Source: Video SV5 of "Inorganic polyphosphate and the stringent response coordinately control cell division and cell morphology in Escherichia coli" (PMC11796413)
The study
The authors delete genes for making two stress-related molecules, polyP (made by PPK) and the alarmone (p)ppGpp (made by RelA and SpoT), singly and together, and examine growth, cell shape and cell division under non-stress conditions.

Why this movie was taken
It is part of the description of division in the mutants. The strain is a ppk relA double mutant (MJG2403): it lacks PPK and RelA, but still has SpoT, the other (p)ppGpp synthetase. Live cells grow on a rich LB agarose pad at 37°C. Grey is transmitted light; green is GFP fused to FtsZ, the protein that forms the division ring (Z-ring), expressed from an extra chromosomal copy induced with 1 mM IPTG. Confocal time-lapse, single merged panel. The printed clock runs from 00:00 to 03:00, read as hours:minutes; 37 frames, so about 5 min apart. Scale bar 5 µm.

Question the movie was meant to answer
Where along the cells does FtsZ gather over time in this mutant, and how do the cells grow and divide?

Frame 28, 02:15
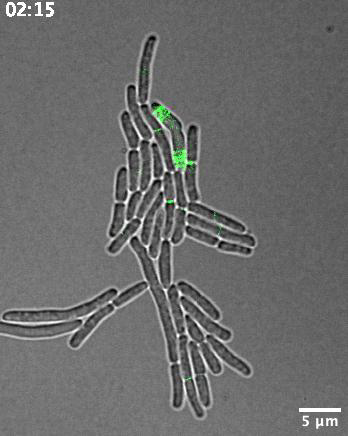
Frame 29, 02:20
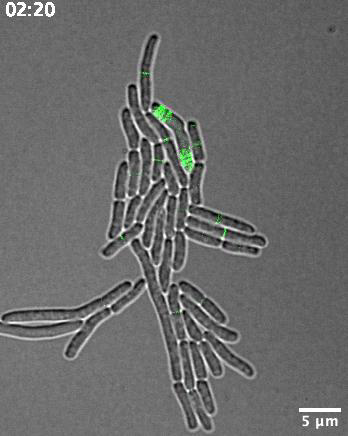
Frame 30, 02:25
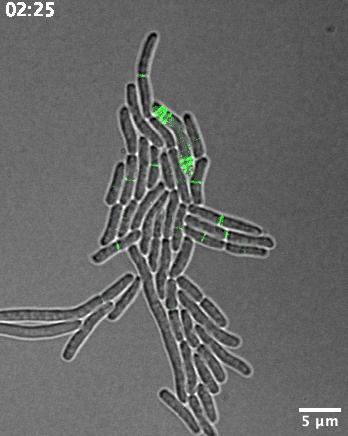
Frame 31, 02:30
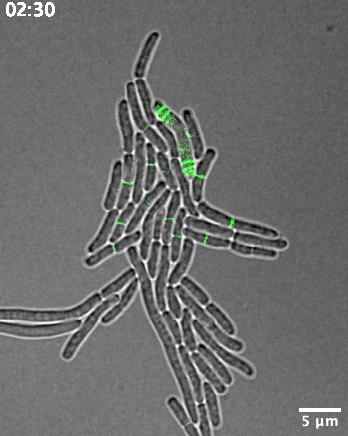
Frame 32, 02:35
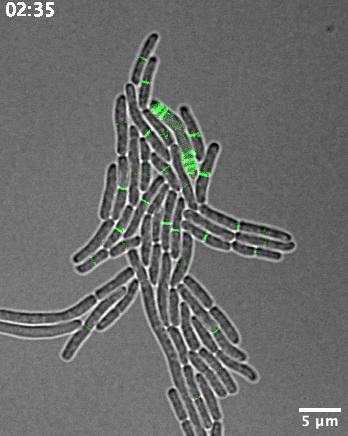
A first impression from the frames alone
Large FtsZ masses switch between transverse stripes and mesh, do not constrict, and sit partly back from the tip. Seen: the masses become multi-banded around 02:30. The lower one blurs to mesh at 02:40-02:45, is striped again at 02:50, and is granular at 03:00, while the upper varies on a different schedule. The upper mass is set back from an FtsZ-poor tip from about 02:05. No minicell is released despite abundant FtsZ near both ends. Known: excess FtsZ can form multiple rings or helices. Inference: this is a dynamic stacked or coiled assembly, perhaps lacking septal partners, with the clear tip perhaps marking residual Min exclusion. The two masses changing at different times argues against a uniform focus shift, though tilt could still contribute.

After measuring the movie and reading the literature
Stacked FtsZ bands near both cell ends
In one bacterium, the division-protein signal jumped and built two growing stacks of crosswise bands near the cell ends while its mid-cell ring faded and it did not divide; whether the bands truly switch to a mesh could not be settled.

One cell, in one movie, carries this finding; five other movies gave no second example.

At 01:25 it is an ordinary short rod with a mid-cell FtsZ ring. Between 01:30 and 01:45 its green signal rises 2.4-fold, against 1.5-fold in its sister. FtsZ gathers near both ends, the mid-cell ring is gone by 02:00, and a shallow notch seen by eye there relaxes soon after. The notch is too small to measure reliably, so a begun and abandoned constriction is not proven. The cell grows to about 12 µm, and no division or minicell is seen.

The masses are banded. From 02:00 on, transverse order exceeds a shuffled control in 25 of 26 measurements (13 of 13 upper, 12 of 13 lower). The bands follow the cell's own axis, so they are not a compression pattern, and the paper's separate GFP panel shows ladder-like bands in the same cell.

Switching between stripes and mesh is not settled. At 02:40-02:45 the transverse score and band amplitude do not fall together, but contrast in the mass core does fall and fewer bands are resolved. The two measures conflict, each has a known weakness, and one clipped plane every five minutes cannot separate rearrangement from tilt. The upper tip is clear by about one pole cap, while the lower gap is not steady, so Min exclusion cannot be judged.

The best reading is an excess of FtsZ in this cell, built into stacked rings or tight coils. Cause and mechanism are untested: total FtsZ, bleaching recovery and late division proteins were not measured. The reporter adds Plac-driven gfp-ftsZ to the native gene, and the authors compare their multiple rings to FtsZ overexpression. Against a simple rule, a very bright triple-mutant filament later divides, and the wild-type movie with the same reporter shows no such cell. A ring-positioning defect may contribute, and an inert aggregate is not excluded.

The paper already shows this cell as six Z-rings, none in the middle, growing without lysis. Figs. S5-S7 were known only from their text, which describes other cells. Multiple non-constricting rings and persistent polar rings are known elsewhere, and the cited overexpression paper was not opened. What is left as new is the history of one cell: surge, end stacks, lost mid-cell ring.

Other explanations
1. Mutant loss of ring positioning (Min or nucleoid occlusion) rather than excess: about 15%. For: off-centre rings in many ppk relA cells (Fig. 5C); none in the wild-type movie. Against: this cell first placed a normal mid-cell ring and the change followed a signal surge. May act together with excess.
2. Inert FtsZ-GFP aggregate: about 10%. For: no constriction, persists to the end. Against: thin transverse bands that lengthen and rearrange. No FRAP, so open.
3. Real conversion between stripes and mesh (the first reader's dynamic claim; can coexist with the above): about 20%. Core contrast and band count dip at frames 33-34; transverse variance and amplitude do not. Tilt, clipping and 5-min sampling are alternatives.
4. Focus: brightfield sharpness rises smoothly 7.96 to 13.8 with no dip at 33-34, but this reflects colony growth too and does not test GFP focus. It cannot make the stacks.
5. Two touching cells: unlikely; outline continuous and the notch disappears.
6. Min exclusion at the tip: cannot tell; the upper gap is about a pole cap and the lower is not steady.

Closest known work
Nearest: PMC11796413 (source; opened), the same cell as a still with six Z-rings, and overexpression as a comparison. Left as new: only the single-cell time course (surge, growing stacks, lost mid-cell ring).
PMC5587298 (opened, passages): ZapC excess gives faulty FtsZ rings that fail to recruit FtsQ, FtsK and FtsN or constrict. Same: many non-constricting FtsZ structures in E. coli. Differs: cause, and dispersed along filaments.
PMC5256927 (opened, passages): minC deletion and Gfp-FtsZ(R379E) give longer E. coli with multiple Z-rings. Differs: defined mutations, no end stacks described.
PMC7078482 (opened, passages): B. subtilis minD, persistent polar rings that fluctuate and compete for FtsZ; cites E. coli FtsZ overproduction making minicells. Differs: species, minicells made.
PMC4429545 (opened, passages): review; spiral FtsZ in cells lacking phosphatidylethanolamine. Differs: lipid mutant.
The FtsZ overexpression paper cited by the source (ref. 120) was not opened and may show the same structures.

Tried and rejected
Transverse variance against shuffled columns: order present in 25 of 26 mass-frames, but the window includes mass edges and it disagrees with core contrast at frame 33, so switching is neither shown nor excluded. Chroma-only stripe analysis: too coarse after compression. Automatic blob axes: angles unstable, so a check contrast is itself uncertain; hand-drawn axes used instead. Halo notch width: unreliable, spoiled by neighbours at frames 34 and 36. Global display gain as the cause of brightening: unlikely, since the sister rose 1.5-fold against 2.4-fold, but the clipped display exaggerates bright cells. Searches found no closer match in titles and abstracts.

